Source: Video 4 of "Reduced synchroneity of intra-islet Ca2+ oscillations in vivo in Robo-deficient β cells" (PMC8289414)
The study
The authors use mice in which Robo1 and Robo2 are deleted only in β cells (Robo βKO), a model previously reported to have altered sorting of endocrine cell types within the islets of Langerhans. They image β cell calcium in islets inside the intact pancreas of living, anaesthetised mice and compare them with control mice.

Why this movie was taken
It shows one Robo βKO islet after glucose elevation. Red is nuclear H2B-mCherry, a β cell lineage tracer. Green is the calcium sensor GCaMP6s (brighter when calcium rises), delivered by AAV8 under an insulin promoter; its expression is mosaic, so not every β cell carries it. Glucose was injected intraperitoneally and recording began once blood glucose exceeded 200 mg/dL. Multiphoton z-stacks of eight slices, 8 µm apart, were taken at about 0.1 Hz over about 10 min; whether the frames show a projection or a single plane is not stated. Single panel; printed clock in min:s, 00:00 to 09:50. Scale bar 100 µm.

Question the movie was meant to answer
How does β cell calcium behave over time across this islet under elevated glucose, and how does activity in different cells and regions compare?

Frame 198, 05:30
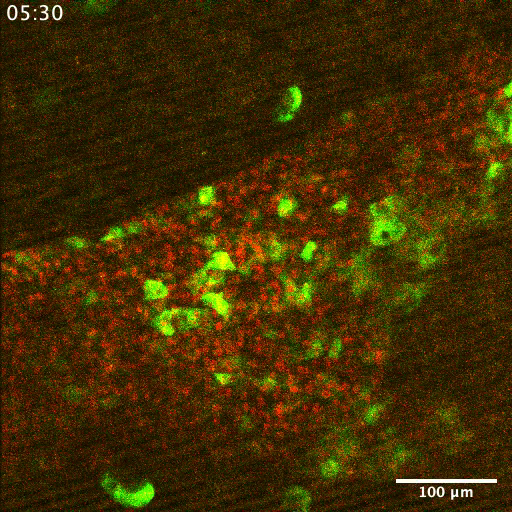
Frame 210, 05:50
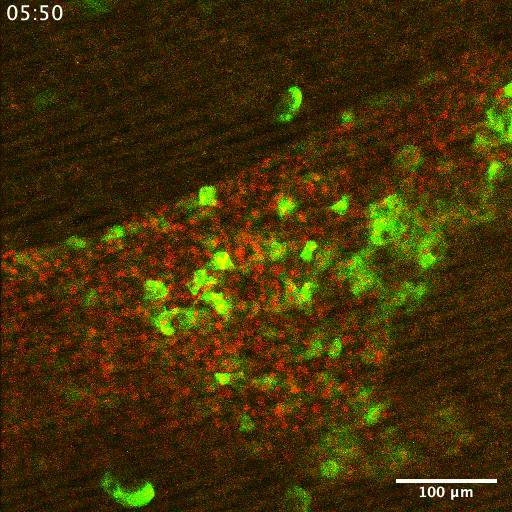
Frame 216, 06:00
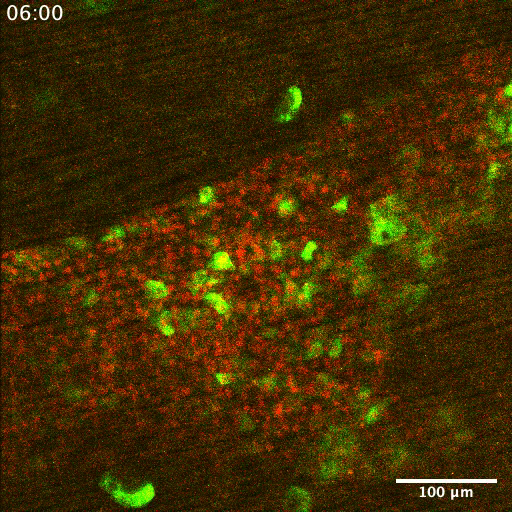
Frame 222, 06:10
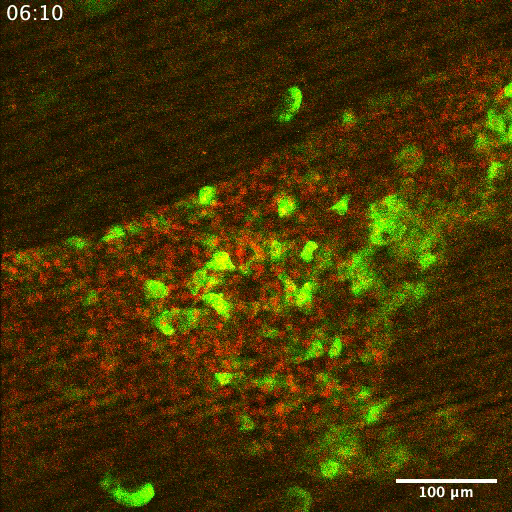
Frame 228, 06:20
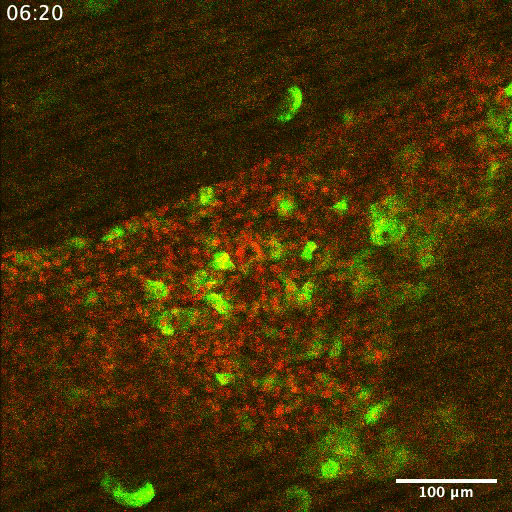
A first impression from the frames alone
A spatial block of inner β cells is recruited minutes late, and its recruitment grows. Frames: these cells stay near their starting level through most of the first active phase, brighten sharply with the centre at 05:30, pulse with the islet afterwards, and are strongest near 08:50-09:00. They remain brighter at 09:50 than at 00:00, while the flank has fallen back. The contact sheet also suggests a correction to my notes: the curved group is faintly brighter at 01:40-01:50 and again at 05:00, so its recruitment may be graded rather than all-or-none; the ring-like cell shows the late switch more cleanly. Established: β cells differ in glucose threshold, and coupling can pull less excitable cells along. Inference: a higher threshold, later local glucose arrival, or the gradual gain of a sparse coupling path would each produce a spatially grouped late start.

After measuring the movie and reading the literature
One side of an islet joins minutes late
In one living mouse islet, 22 of 78 measured insulin-cell spots, all on one side, stayed mostly quiet through a full bout of calcium activity elsewhere, then became active up to several minutes later, about half of them in the same 10-second frame.

The cause of this event is untested; what follows establishes the event in one islet and ranks explanations.

Beta cells in an islet usually share calcium activity through electrical coupling. Here one side of a Robo knockout islet joined minutes late. The movie contains 60 time points. Of 78 responding spots, 22 had an early rise under half their largest one, and all 22 lie on one side of a line. Across twelve choices of cut-off, one line separates 95-99% of spots, never more than 91% after shuffling. The territory is not inner: it reaches the upper-left margin.

While the rest went through an active phase from 1:30 to about 4:00, the median late spot stayed near a tenth of its maximum. At 5:30, 8 of the 11 strongest late spots jumped well beyond their noise, and 9 of 11 did so after local background was removed. But only 10 of all 22 crossed their 40% mark at 5:30, and stragglers ran to 8:20, so this is not one switch for the whole block. Border cells such as the curved group fired in both phases. Growth was seen in 18 of 22 late spots but also in 40 of 56 early ones; staying raised at the end is more specific to the late side.

Drift is about one pixel, nuclear texture is steady and a green cell inside the territory is unchanged. Red light at the strong spots did rise at 5:30, probably from green bleed-through.

I favour a less excitable, weakly linked territory, at about 50%. Fully active cells lay just across the border, yet activity did not cross, and later pulses were shared. Several measurements weaken this. The earlier low correlation partly reflects silence. The pre-rise is small. Late spots do not lag near-border neighbours at 8:50-9:00. A slow region that skipped a cycle remains a serious rival, because only two phases were recorded.

None of five other movies shows a one-sided late group, though only two of those are asynchronous knockouts.

The paper plots part of this: Fig 4B stills, traces 2 and 4, and left-side correlated areas. It presents them as unsynchronised regions; the passages read do not discuss late joining. The other in vivo figures, including Fig 3 and Fig 4 supplement 3, show none. The nearest known paper I opened, PMC12709238, reports neighbours activating in clusters ex vivo. What is left as new is one in vivo example.

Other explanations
1. Skipped cycle or longer intrinsic period (about 32%): recording starts after glucose passes 200 mg/dL, so earlier activity is unseen. For: 14 of 56 early spots were still falling from earlier activity at 0:00, and only two phases are recorded. Against: late spots were flat then (median fall -0.9, maximum 5.6). Needs a longer recording; cannot be run.
2. Later local glucose arrival (about 8%): 2-NBDG fills control and Robo KO islets in about 3-4 s (Fig 6), and the authors argue against delayed perfusion. But this islet's vessels were not imaged.
3. Nerve, hormone or other paracrine input on one side (about 7%): untested; the shared frame in 10 of 22 permits it.
4. Drift, focus or display scaling (about 3%): flat red texture, stable reference cell, and a background-subtracted jump in 9 of 11 strong spots argue against it. The red rise at 5:30 is the one measurement that could favour it.

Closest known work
Nearest opened: PMC12709238, slices and isolated islets: neighbouring beta cells are activated in clusters that overlap later functional communities. Same: late group is contiguous. Differs: ex vivo, controlled glucose; passages read do not describe a territory sitting out a slow active phase.
PMC9506623 (opened): response time is spatially organised, with several domains in some islets; first-to-last range 14-292 s. Same: spatial order, minutes of spread. Differs: isolated islets, known glucose onset.
PMC6624746 (opened): delayed activation and waves confined to sub-regions, modelled from differences in excitability, delay and coupling. Same: my preferred mechanism. Differs: slices and model.
PMC11820133 and PMC5040430: abstracts only.
Left as new: one in vivo example, in a Robo KO islet, of a sharply one-sided group sitting out one phase beside fully active cells and then sharing pulses.

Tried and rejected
Focus or drift as cause: unlikely. A logistic border width fit was poor (about 260 px) and is not used, so border sharpness rests on separation of spots, not a measured width. One-step entry of the whole block: narrowed to 10 of 22. Late-group lag at 8:50-9:00: dropped. Growth at every pulse and growth unique to the block: rejected. 'Inner' location: rejected. Unequal windows in Video 1 gave 18 of 55 'late', unclustered, because they cut cycles unequally; equal halves gave 1 of 56. Video 5 lobes: out of phase, but each is active early.

